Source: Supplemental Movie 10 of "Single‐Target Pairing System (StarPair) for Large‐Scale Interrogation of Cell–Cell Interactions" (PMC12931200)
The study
The authors build a microfluidic system that encapsulates single cells or beads in water-in-oil droplets, then pairs and merges droplets to combine chosen targets. Here the intended contents are one human NK-92MI natural killer cell, one human K562 cancer cell and one bead coated with anti-IFN-γ capture antibody, plus detection antibody labelled with blue Alexa Fluor 350. IFN-γ captured on the bead concentrates the label and raises the droplet's peak fluorescence.

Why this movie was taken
It shows the sorting step after co-incubation (12 h at 37 °C in the methods). Reinjected droplets, spaced by oil, are read by a fluorescence detector and can be deflected dielectrically at a fork with an upper and a lower outlet channel, according to a fluorescence threshold. Single greyscale view; the fluorescence readout is not shown. The bright spot and dark shapes are unlabelled. Recorded at 1000 fps, played at 20 fps (1 ms per frame if no frames were dropped); no clock. Scale bar 100 µm.

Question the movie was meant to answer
How do individual droplets travel through the sorting junction, and which outlet does each enter?

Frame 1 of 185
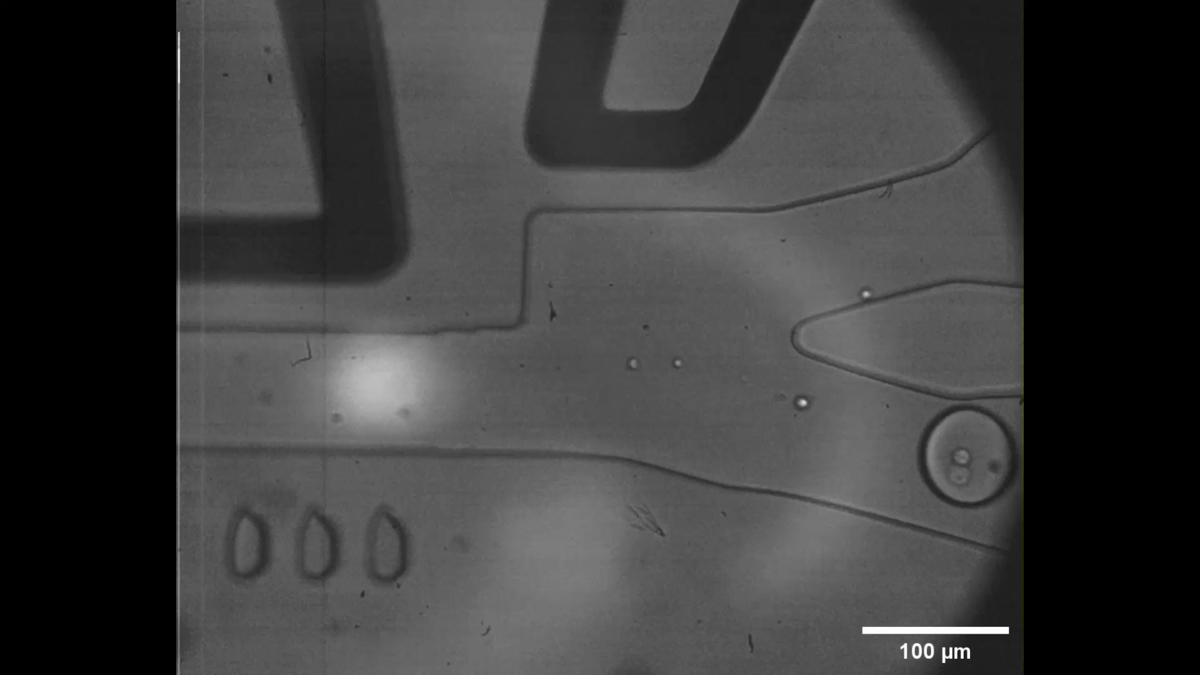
Each droplet is a sealed, picolitre-scale reaction chamber in which one natural killer cell may have met one target. K562 cells carry little or no MHC class I, so they barely engage the inhibitory receptors of NK cells. In other work, NK-92 lines that contact them form synapses, release lytic granules and secrete IFN-γ. The droplet holds that cytokine close to its source, and the capture bead gathers it with the labelled detection antibody, turning hours of secretion into one concentrated fluorescent point. The sorter now tests whether that signal can decide a droplet's fate. The bright spot in the inlet is probably the detection light, and the dark shapes beside the upper wall are probably the electrodes that would pull a chosen droplet upward.

At this moment one droplet, about 65 µm across, is already in the lower outlet, and no other is in the junction. It carries two rounded bodies in contact and a smaller, darker one apart, which fits two cells and a bead, though which is which cannot be settled without labels. The touching pair could be an NK–target conjugate, or just neighbours. The lower path is probably the undeflected default, but this droplet's IFN-γ level and the field state are not shown.

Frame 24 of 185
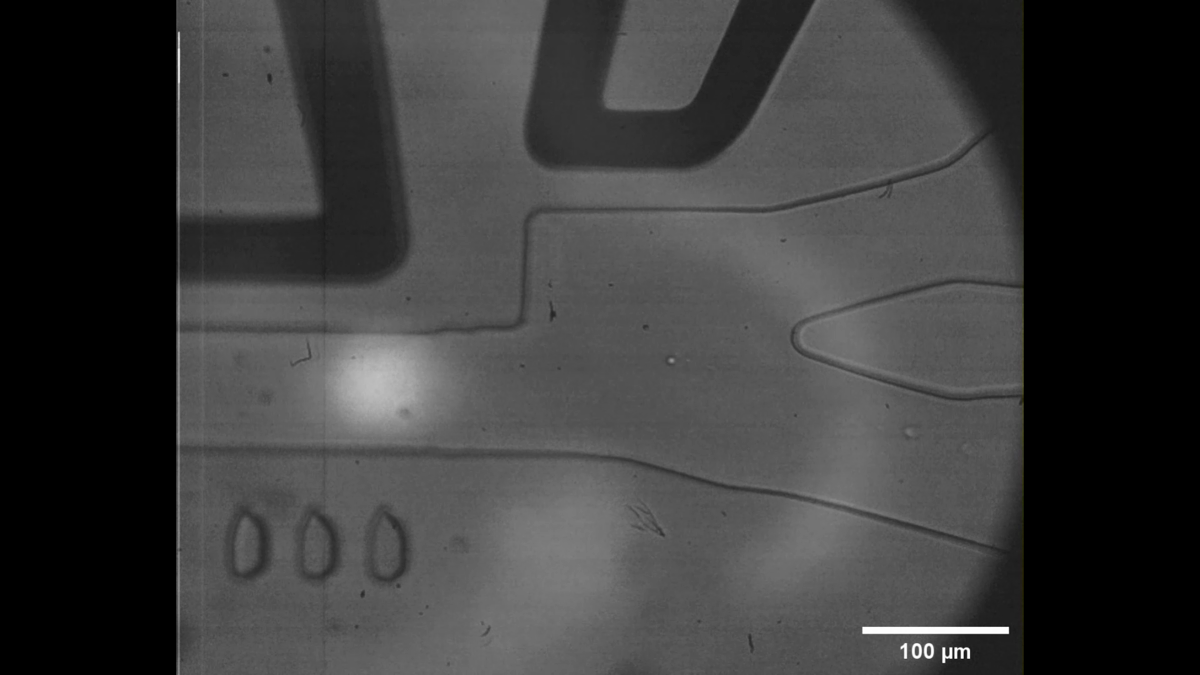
A second droplet crosses the junction and takes the lower outlet, too fast for the cells' biology to change: any IFN-γ the detector reads was secreted during the earlier incubation. The droplet passes the light at about 85–90 µm/ms (at 1 ms per frame), stretches across the flow and slows to about 35 µm/ms as the channel widens, then speeds again to about 50 µm/ms beneath the tip of the divider. By the current frame it has left, with only small bodies in the oil. Most of these sink into the lower outlet, but one has crept along the divider into the upper outlet at only about 8 µm/ms, so some oil flows that way too.

The droplet carries two pale rounded bodies, probably cells, and a compact dark one, probably the bead. The bead sweeps past the lower pale body during the crossing, while the two pale bodies stay apart, probably because the droplet's internal flow tumbles them. Contacts with the bead or between bodies seen here, including the touching pair noted earlier, are therefore weak evidence of lasting adhesion or an NK–target synapse.

The lower route fits a droplet that was not selected, but neither its fluorescence nor the field is shown.

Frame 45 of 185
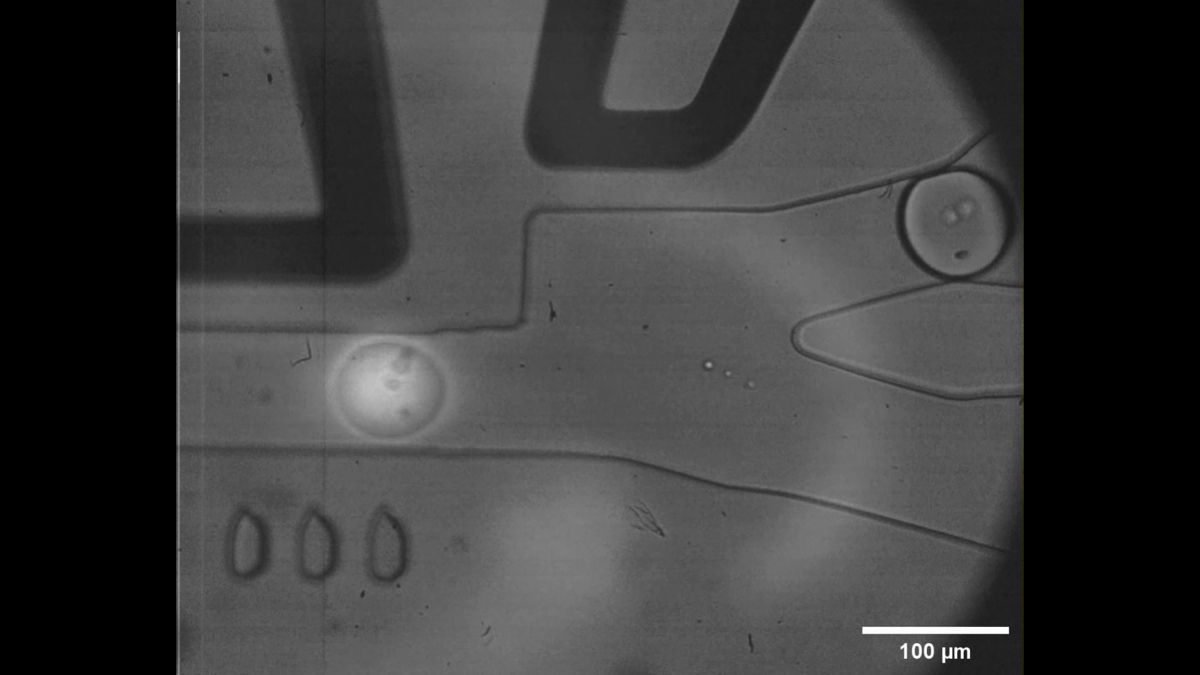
The sorter now treats a droplet differently: the third one is pulled into the upper outlet, which fits an IFN-γ signal above threshold, though no readout is shown. Just past the detection spot its front already leans toward the electrode. Within about 4 ms it rises some 70 µm and presses against the wall beneath the electrode, stretched to about 100 µm. It lags there with a trailing corner, then rounds up and enters the upper channel. This is what dielectrophoresis should do: polarizable water in oil is drawn toward the strongest field, and surface tension restores the sphere as the pull weakens.

Two rounded bodies, probably cells, and a darker one, probably the bead, travel inside. The two bodies stay side by side through the stretching, so this pair may adhere better than the contents of the previous droplet, but 14 ms cannot prove a synapse.

The next droplet is now in the detection spot, its route undecided.

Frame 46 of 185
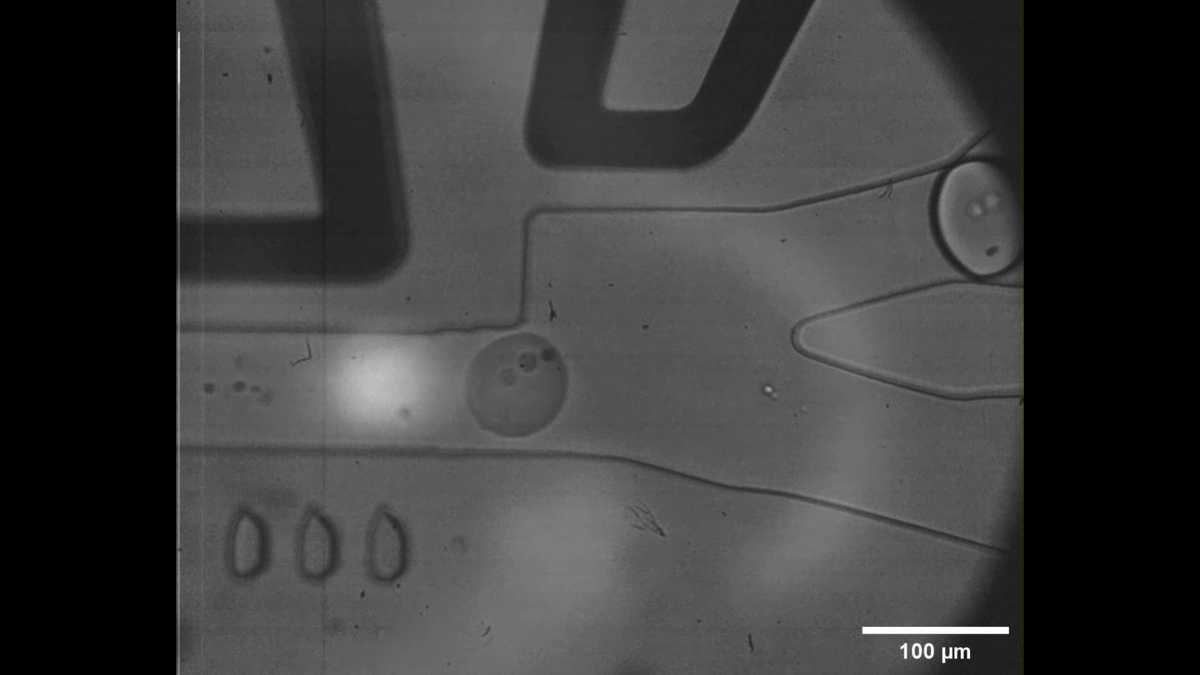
The third droplet completes its passage into the upper outlet, while the fourth leaves the detection spot with no clear sign yet of being selected. The third droplet's rear advances about 20 µm in 1 ms as it shortens along the flow and widens across it, probably because its front slows; the edge of view hides the front. Its paired bodies stay side by side and the darker one moves with them, so this shape change does not visibly disturb its contents.

The fourth droplet advances nearly 90 µm, yet stays round and almost level, without the early lean the third showed. It carries three bodies in a loose row, consistent with two cells and a bead, but a filled droplet need not be IFN-γ-positive.

Small bodies in the oil, possibly satellite droplets, drift below the divider tip. Dielectrophoretic force falls steeply with size, so they probably follow the carrier flow, supporting the lower path as the default.

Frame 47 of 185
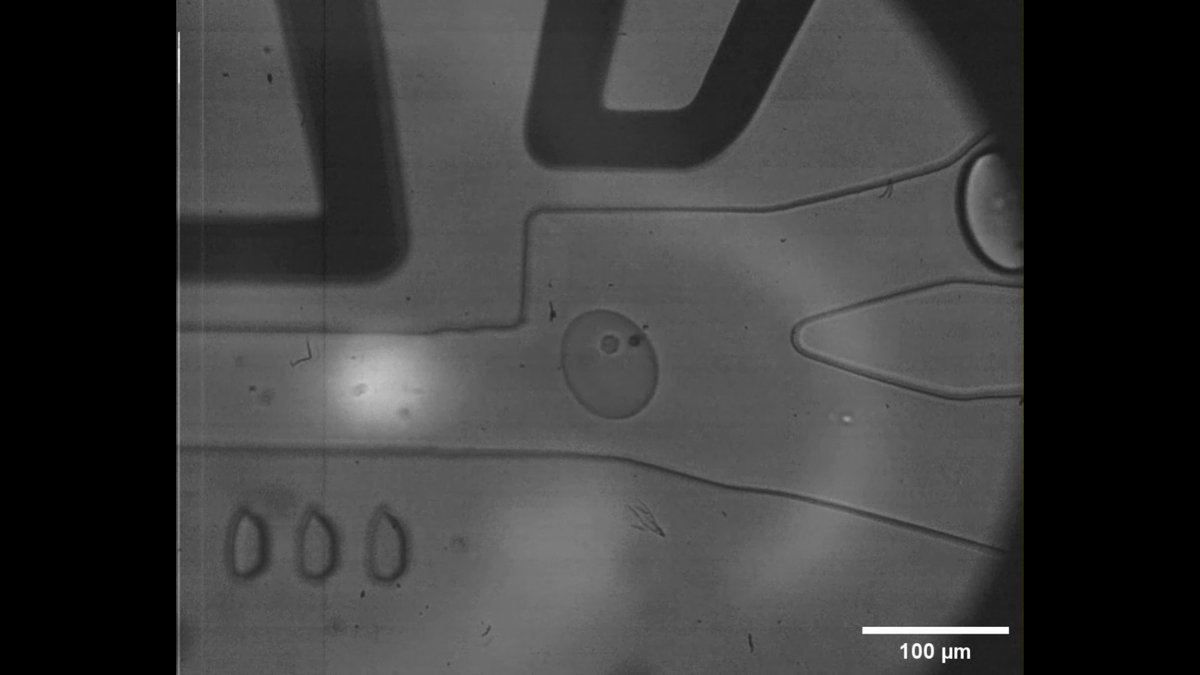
The fourth droplet enters the wide part of the junction and begins to rise, but this does not yet show that it has been selected. It slows to about 63 µm in 1 ms, climbs about 14 µm and stretches slightly across the flow. The oil spreading upward past the step in the wall could cause all three; a dielectrophoretic pull could add to the rise. Unlike the third droplet, it forms no point toward the electrode and is not pressed to the wall, so its outlet remains open.

Inside, a rounded body, probably a cell, and the darker probable bead keep nearly the same spacing. The fainter third body is no longer distinct; it has probably left the focal plane or slipped behind a neighbour, since the droplet stays intact.

The third droplet keeps moving along the upper outlet at about 20 µm/ms. A small body in the oil covers about 50 µm beneath the divider, further support for a lower default path.

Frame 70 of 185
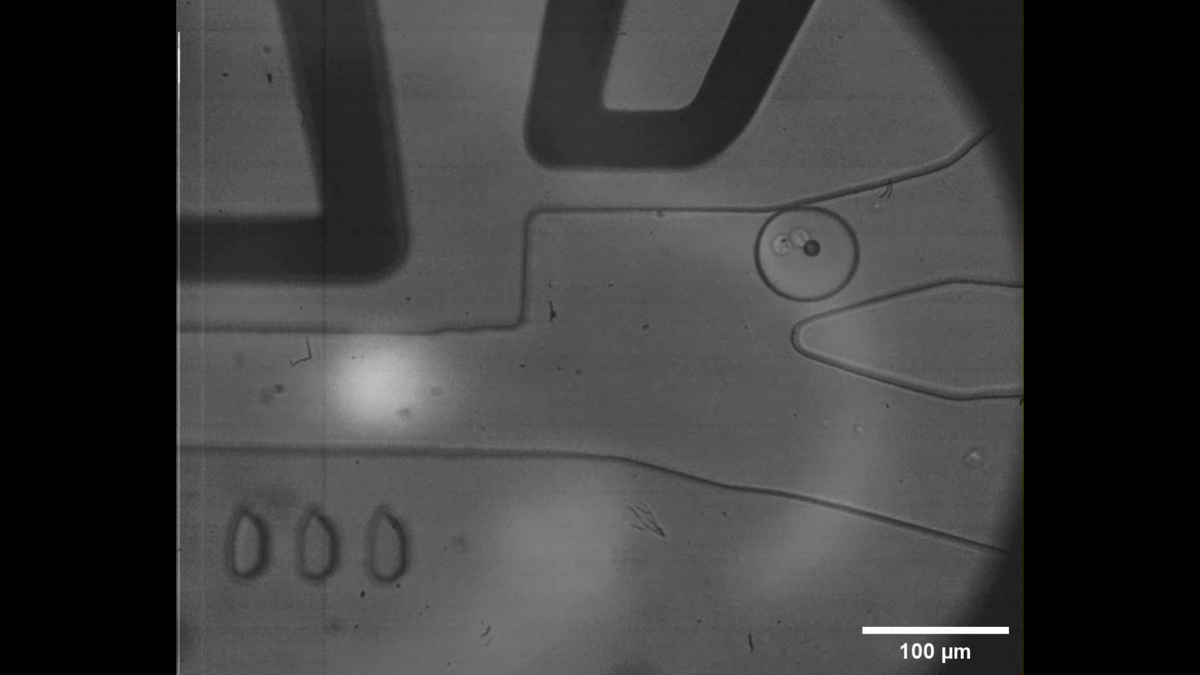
The sorter sends the fourth and fifth droplets opposite ways, although each seems to carry two cells and a bead, so its choice does not simply follow droplet contents. After its small rise the fourth sinks about 65 µm in 5 ms and enters the lower outlet, so that rise was probably just spreading oil flow. Its faint third body reappears, and the probable bead now lies well away from the other two, which touch briefly and then separate again.

The fifth droplet stretches obliquely toward the electrode just past the detection spot, rises nearly 80 µm in about 4 ms to the wall, then rounds up at the upper outlet's mouth. This repeats the third's path and fits dielectrophoretic selection. Its two pale bodies, probably cells, stay side by side while the probable bead swings from the rear to rest beside them.

The difference may reflect IFN-γ output: NK cells vary in secretion, or a pair may lack an NK cell or a productive synapse. Without the readout, a sorting error remains possible.

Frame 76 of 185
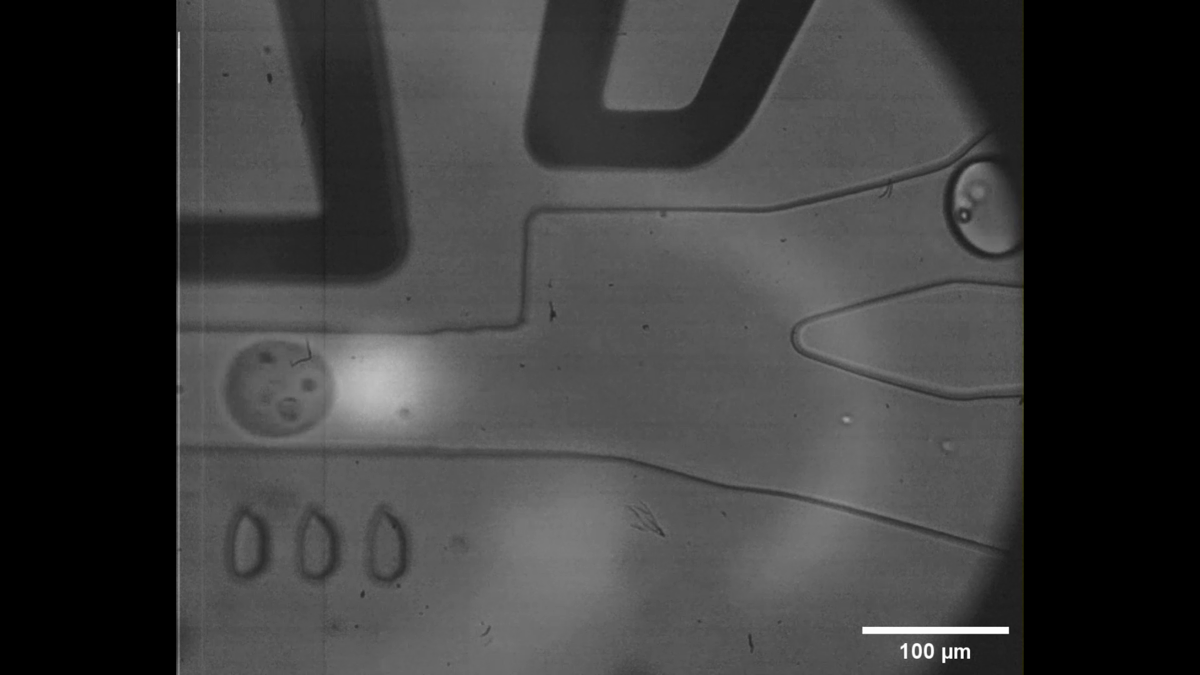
The fifth droplet completes its passage into the upper outlet, and its contents show how loosely position inside a droplet reflects adhesion. It travels at a steady 20 µm/ms or so, then shortens along the flow as the third did. Inside, the probable bead falls back about 25 µm relative to the droplet's rear, passing across the pale probable cells until it lies behind the leading one and hides the other. Internal circulation probably drives this: liquid near the walls lags behind the droplet. The bead is therefore apparently not stuck to the leading cell, while the cell pair's contact can no longer be judged.

Small bodies in the oil take the lower path at about 45–60 µm/ms, suggesting that this branch carries the faster flow and that entering the upper one needs a push.

The sixth droplet arrives at roughly 90 µm/ms with about three bodies and only touches the detection spot, so its fate is open. The oil gap has let the fifth clear the junction before the next reading.

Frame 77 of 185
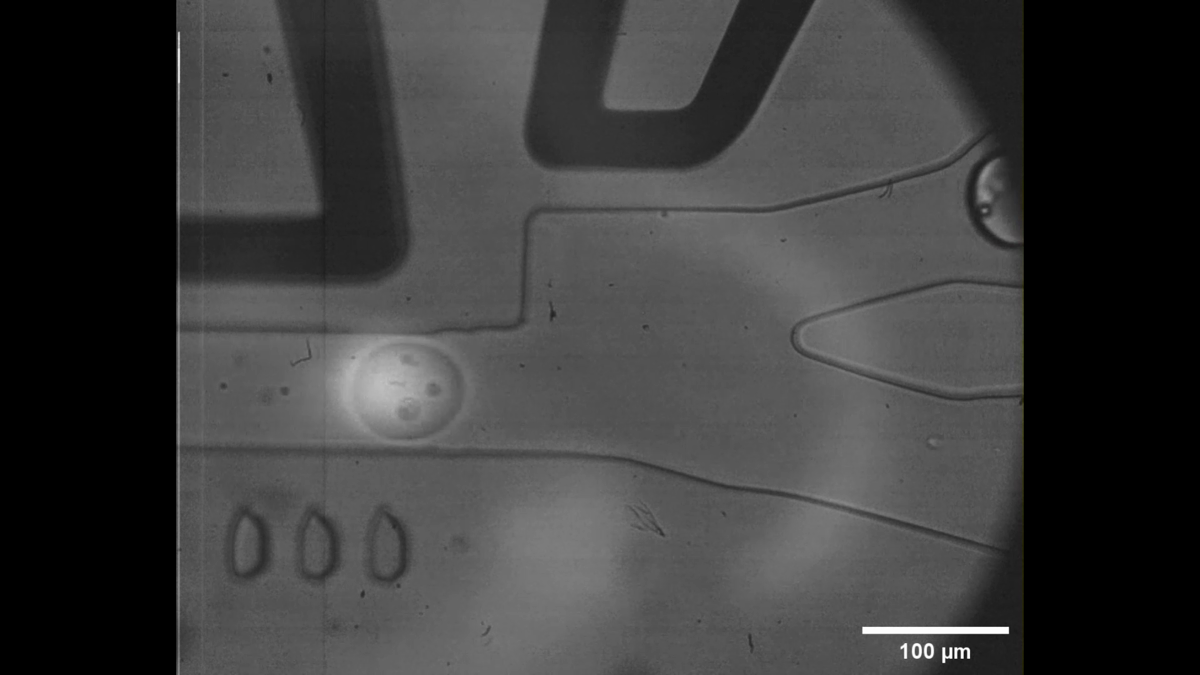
The sixth droplet is now being read: it moves about 87 µm into the detection spot, and all three of its bodies lie in or near the light. The signal sought here is anti-IFN-γ label gathered on the bead, which should stand out as a peak above the diffuse label in the droplet. Cytokine left in solution would add much less to that peak.

The droplet stays round and level, without the early lean of the third and fifth droplets. This does not yet mean rejection, because the pull may begin just after the reading.

Its uppermost body shifts forward about 10 µm relative to the droplet while the other two move little, so internal flow probably carries it and it is not firmly bound to them. The compact dark body is probably the bead, the paler two cells.

The fifth droplet advances only about 15 µm along the upper outlet, its probable bead keeping pace with its rear, while a small body below covers about 60 µm, again consistent with a faster lower branch.

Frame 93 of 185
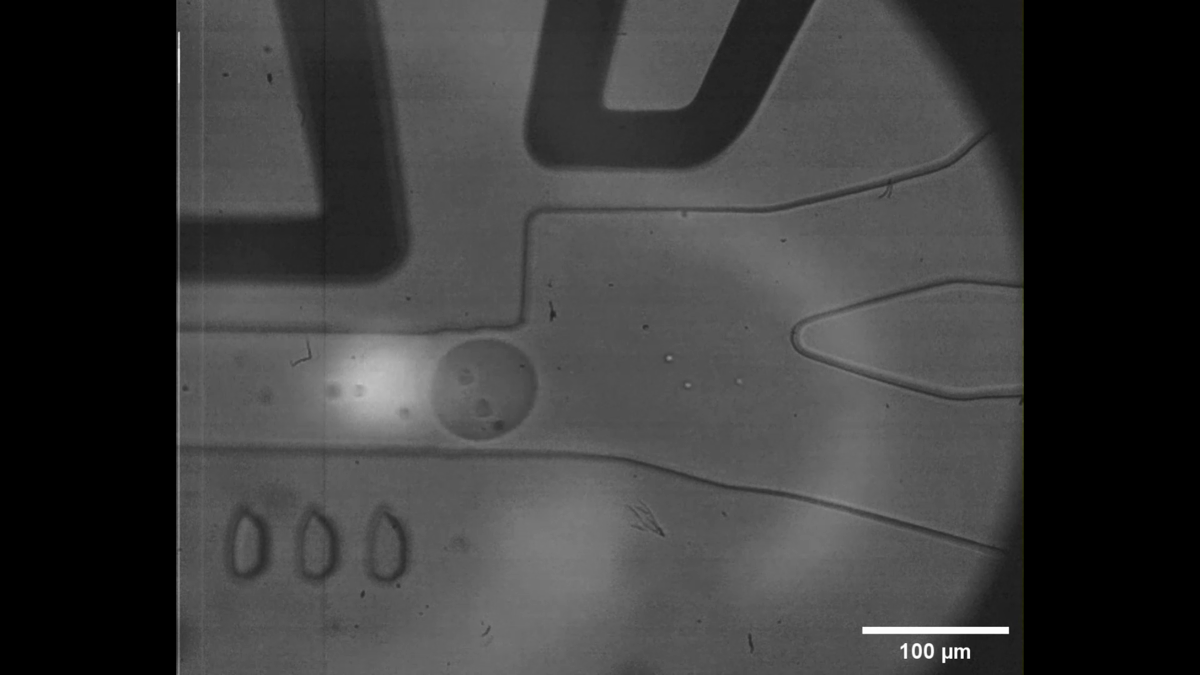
The sixth droplet, although loaded, goes unselected and follows the carrier oil into the lower outlet. It rises about 18 µm in the first 3 ms at roughly 60 µm/ms, then slows and sinks beneath the divider without forming a point toward the electrode. This repeats the fourth droplet, so a small rise here is probably just oil spreading into the wide chamber. Only droplets three and five have gone up so far.

Inside are a pale, textured body about 18 µm across, a size that fits K562, and several smaller ones, so "three bodies" was probably an undercount. The extras could be debris or fragments of a dying cell. Cell killing and IFN-γ secretion are separate NK outputs, so neither the count nor the fragments predict the signal.

Small oil-borne bodies follow it down, one riding at its rear. After a droplet-free gap, the seventh has just passed the detection spot with three visible bodies, still round and level; its outlet remains open.

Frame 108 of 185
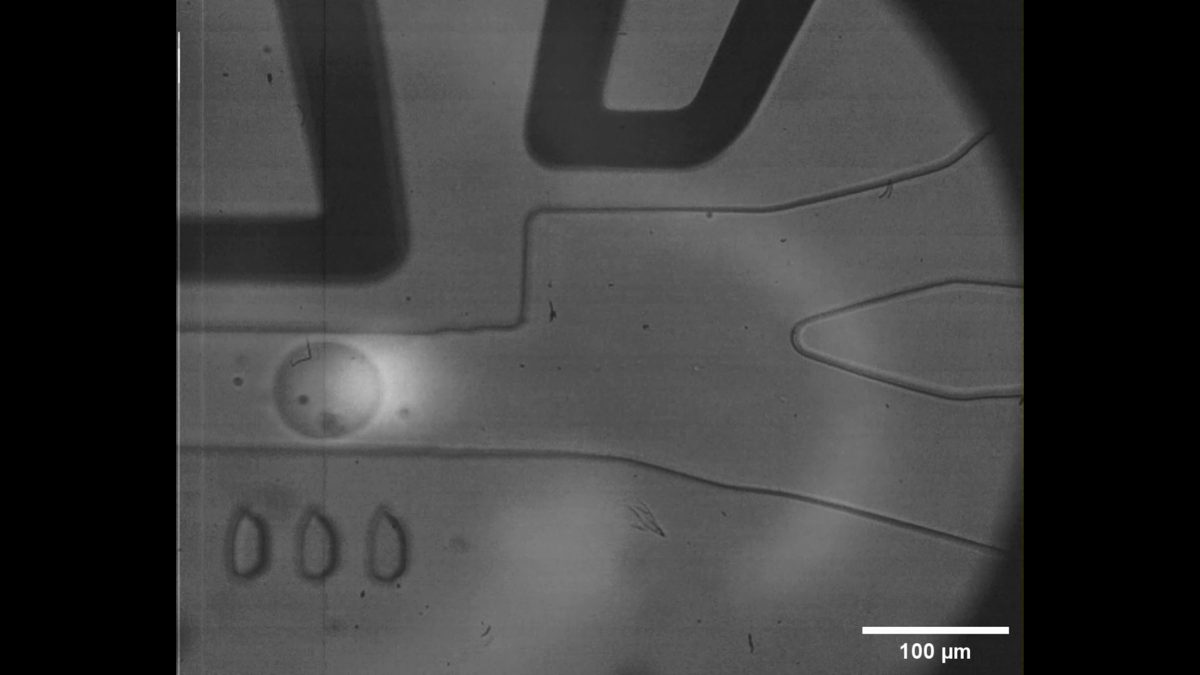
The seventh droplet goes unselected, so loaded droplets again part ways: two of seven have now gone up. It rises about 20 µm in 2 ms at roughly 60 µm/ms, stays nearly round, then slows to about 35–40 µm/ms, sinks beneath the divider and leaves by the lower outlet with small oil-borne bodies behind it. This repeats the fourth and sixth, so the early rise is probably the default flow. Two pale bodies and a compact dark one still travel inside, which fits two cells and a bead; the pale ones lie well apart throughout. Too little IFN-γ would explain the route, whether from a weak secretor, no productive synapse or a missing NK cell, and so would two cells of the same kind.

After a clear oil gap, the eighth droplet enters the light about 16 ms behind the seventh, roughly 60 droplets per second. It carries a compact dark body, probably the bead, in its rear half, and an irregular cluster near its middle that may be touching cells. None has yet reached the brightest light, so any bead-bound label has probably not been read and its outlet remains open.

